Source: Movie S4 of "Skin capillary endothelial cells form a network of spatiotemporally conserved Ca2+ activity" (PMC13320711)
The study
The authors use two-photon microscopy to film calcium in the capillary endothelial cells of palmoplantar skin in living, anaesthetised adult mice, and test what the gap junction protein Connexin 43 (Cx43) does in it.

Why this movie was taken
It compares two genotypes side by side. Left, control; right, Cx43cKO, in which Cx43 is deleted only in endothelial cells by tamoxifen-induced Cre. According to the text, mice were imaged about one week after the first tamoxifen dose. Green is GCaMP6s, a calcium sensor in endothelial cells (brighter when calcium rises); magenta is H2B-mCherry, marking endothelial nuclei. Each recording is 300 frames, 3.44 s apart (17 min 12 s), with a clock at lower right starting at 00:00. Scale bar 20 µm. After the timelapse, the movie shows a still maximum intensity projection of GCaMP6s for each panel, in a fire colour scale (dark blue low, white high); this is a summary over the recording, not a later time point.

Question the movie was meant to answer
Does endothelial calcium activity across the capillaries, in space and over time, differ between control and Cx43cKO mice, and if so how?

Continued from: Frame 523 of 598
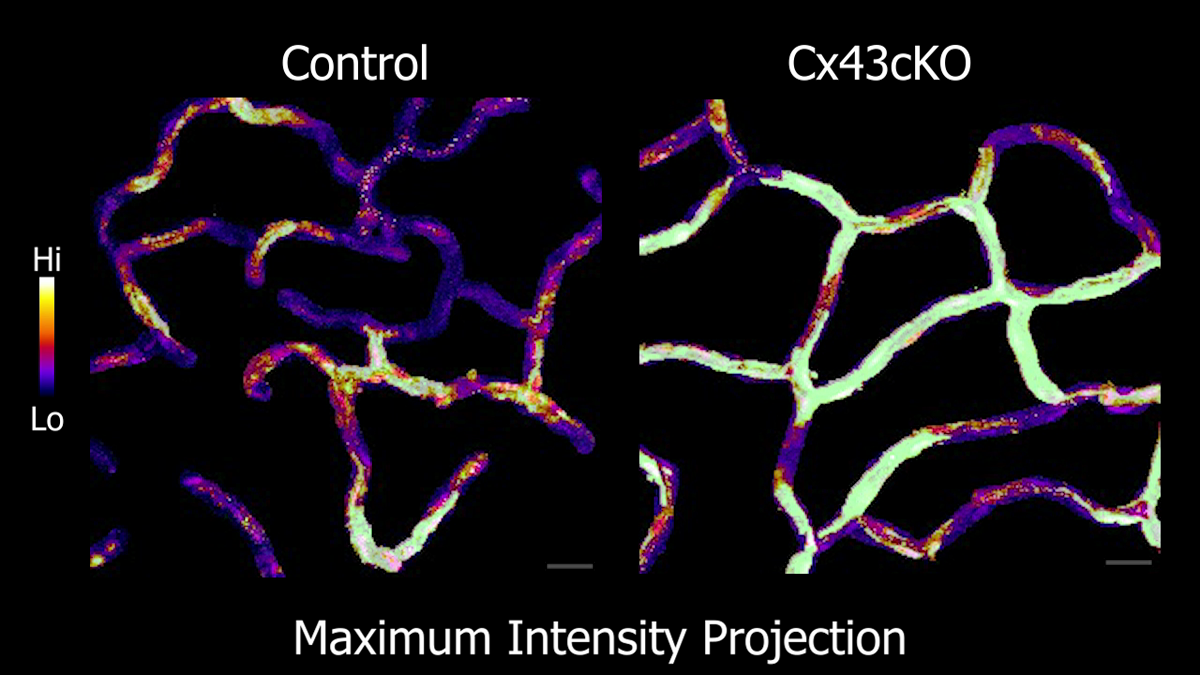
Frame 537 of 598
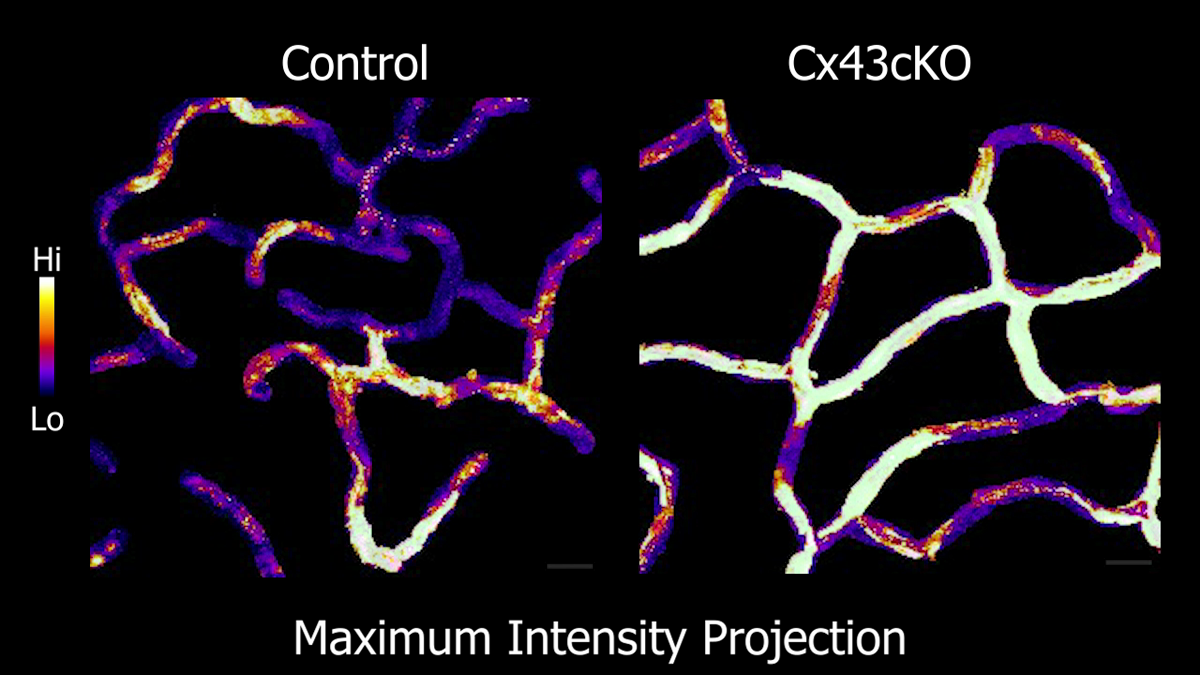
The endothelial cells show no new calcium change; the leftover timelapse signal has almost gone, so the peak-GCaMP6s summary can now be read more safely.

In control, calcium meets a sharp boundary at the upper end of the connecting segment: the segment peaks near the top of the scale, while the long curved vessel it joins stays low. Strong, repeated firing there evidently did not recruit the neighbour strongly, perhaps because coupling is weak, the messenger is diluted or the sensor is sparse. The short low stretch before the right-hand junction is now clear as well, which favours separate pulses on either side.

In Cx43cKO, the high cells are not one continuous block either. Those at the upper-left branch are separated from the central group by moderate peaks in the upper cross-segment and the vessel down to the central-left junction. This supports persistence set largely cell by cell, although saturation still hides differences among the highest cells.

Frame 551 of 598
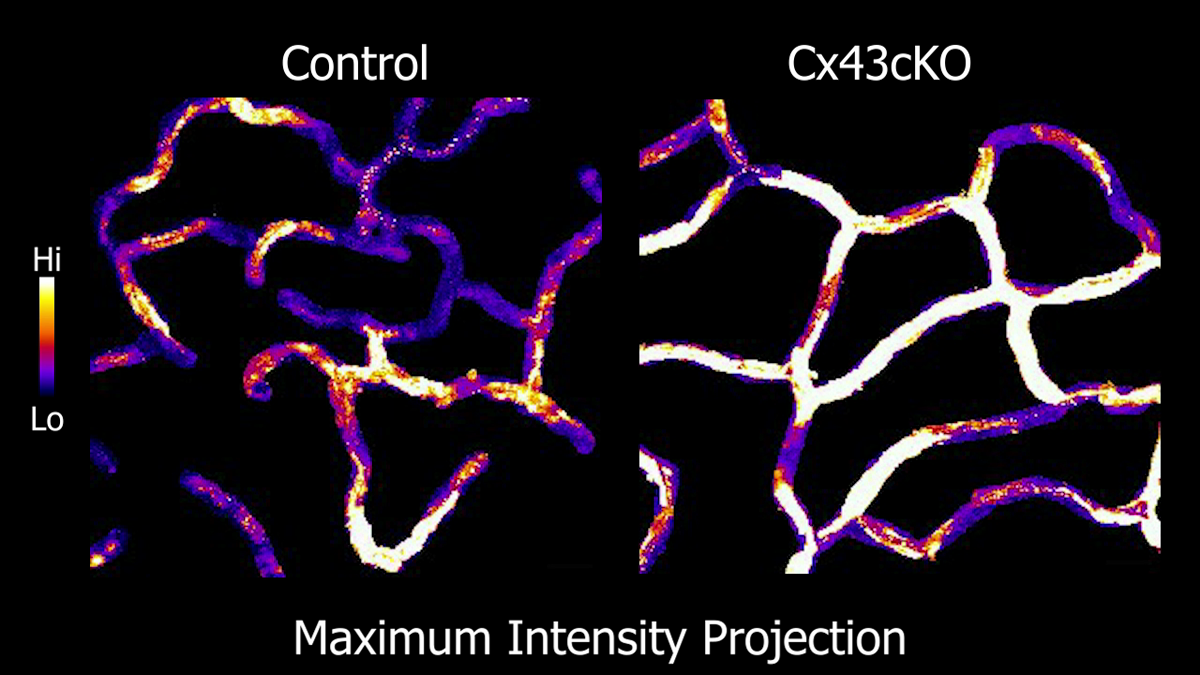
The endothelial cells show no new calcium change. The peak-GCaMP6s summary is now essentially free of leftover timelapse signal, so peak levels can be set against the timing seen earlier.

In Cx43cKO, persistence and peak height mostly go together: the central cells that never visibly cleared sit at the top of the scale, whereas the upper cross-segment and the arch, which rose and fell, reach mostly moderate peaks. The cell at the upper end of the linking vessel is an exception, at the top of the scale although it cleared and came back. Control cells at the bend of the V-shaped vessel also reach the top, yet they repeatedly returned toward rest. A high peak alone therefore does not lock a cell in the high state. With Cx43 present, something still ends the signal, perhaps pumps outpacing entry, or IP3 and calcium draining into neighbours. Without it, the messenger may stay trapped and keep release or entry going, though this is a guess that the movie cannot test. Saturation and possible differences in sensor expression still limit comparison of absolute levels.

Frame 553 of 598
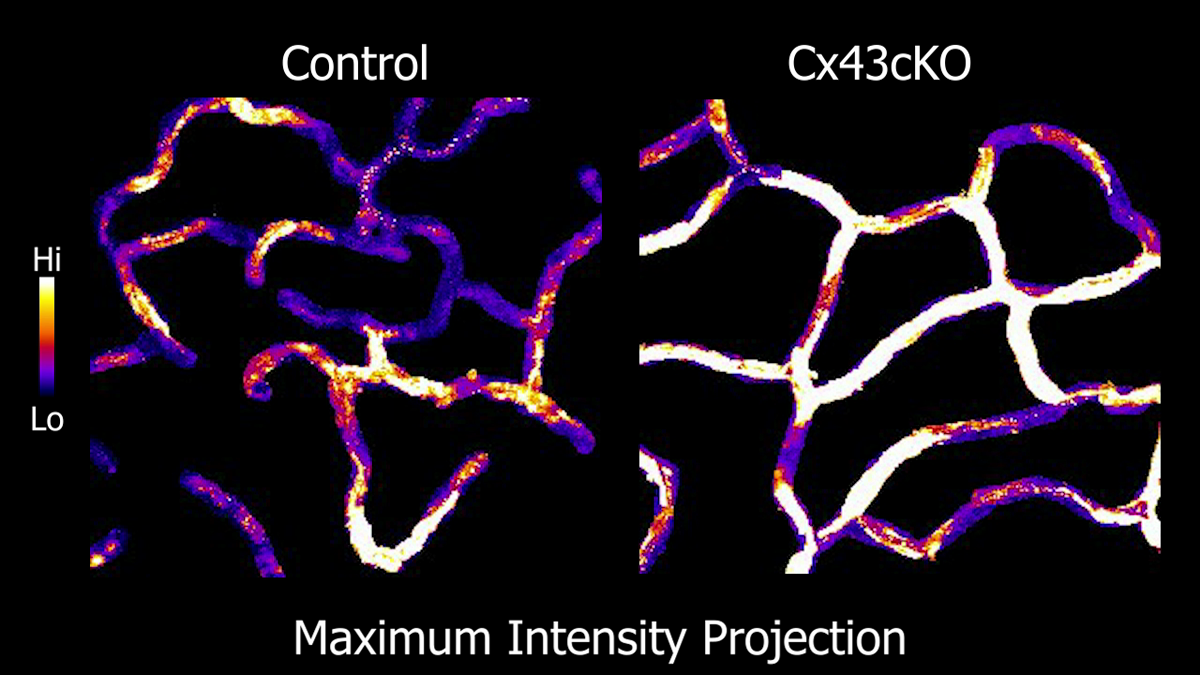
The endothelial cells show no new calcium change, because the finished peak-GCaMP6s summary is simply being held on screen.

The summary does help with one open question: whether a shared stimulus such as blood flow could set which cells signal. Cells along one unbranched tube carry the same flow, yet in the Cx43cKO lower diagonal vessel, cells at the top of the scale give way to a low far end. In control, peaks in the V-shaped vessel climb from moderate in one arm to very high at the bend. Flow alone therefore probably does not decide peak calcium. Differences between cells in receptors, stores, entry channels or sensor level could, although local vessel width also alters shear. With one field per genotype, the summary supports broader high calcium without Cx43, while the evidence that it lasts longer still comes from the timelapse.

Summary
Skin capillary endothelial cells form a network of joined tubes, and each cell can raise and clear calcium, probably through release or entry followed by pumping. In control, cells pulsed at scattered sites from 00:00 to about 17:05, mostly for seconds to tens of seconds. A few signals lasted longer: the V-shaped vessel's bend was high for about a minute from 04:00, the arm beside it from 10:36 to about 11:48, and a top-vessel cell was often moderately raised. Neighbours sometimes rose in order, as at 03:43-04:00, but orders varied and no wave swept the network. At 11:07-11:10 four separated sites jumped within one 3.4 s step, then cleared at different times.

In Cx43cKO, a group of adjoining central cells was already high at 00:00 and never visibly returned to rest. Around them, other cells still changed: the side vessel entering the central-left junction pulsed throughout, the cell at the upper end of the linking vessel cleared by 01:40 and came back at 02:14, and the arch rose near 04:00 and 06:32. Clearance was therefore not lost everywhere. The closing projection adds no new events: it shows patchy control peaks and long high stretches in Cx43cKO.

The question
Yes, calcium activity differs in these two fields. Control activity is mostly brief and moves among sites; much Cx43cKO activity is prolonged and spatially fixed in particular cells, with pulses around them. About a quarter of the imaged Cx43cKO vessel area stayed above mid-brightness for at least 90% of the recording, against under 1% in control. Frames 1, 107 and 295 show this, with the same Cx43cKO cells high while the active control cells change. Frame 553 shows broader high peaks in Cx43cKO but carries no timing. The movie answers the question only partly: it has one field per genotype, saturated display, possible sensor differences and no view of how the high state began. It cannot show whether Cx43 loss acts through trapped messengers, altered entry or changed flow.

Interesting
1. Persistent Cx43cKO cells border quiet or pulsing ones, and this pattern held for 17 min. Deletion could be mosaic, or some cells could be prone to sustained entry. In a companion film (Movie S7), GCaMP6s in a Cx43cKO field is about 40% lower after nifedipine and little changed after the vehicle DMSO, which points to entry through L-type channels; but the nuclear marker dimmed there too, so imaging depth may contribute. The pattern is clear; its cause is not. Stain the same field for Cx43 after imaging, and repeat the block with a calcium-independent reference.

2. Control cells at the V-shaped bend and connecting segment fire repeatedly, while the long curved vessel stays low (frame 553). Local geometry, pericyte contact or receptor level could create such hot spots. The pattern is clear here, and the titles of companion Movies S2 and S3 report that a cell's activity status is kept over 24 hours and 14 days, so such spots may last. Re-image this field with flow measurement, pericyte labelling and a sensor reference.

3. The near-simultaneous control rise at 11:07-11:10 is too fast and too scattered for passage from cell to cell along the dim stretches between. A shared stimulus such as a flow change could cause it; it exceeds what shuffled timings usually give, but it is one event. By contrast, the lower-left pair fired in opposite orders (01:29-01:50, 11:34-11:41), and loop crest and limb showed no order beyond chance. Film flow and calcium together, then uncage IP3 in single cells of both genotypes.

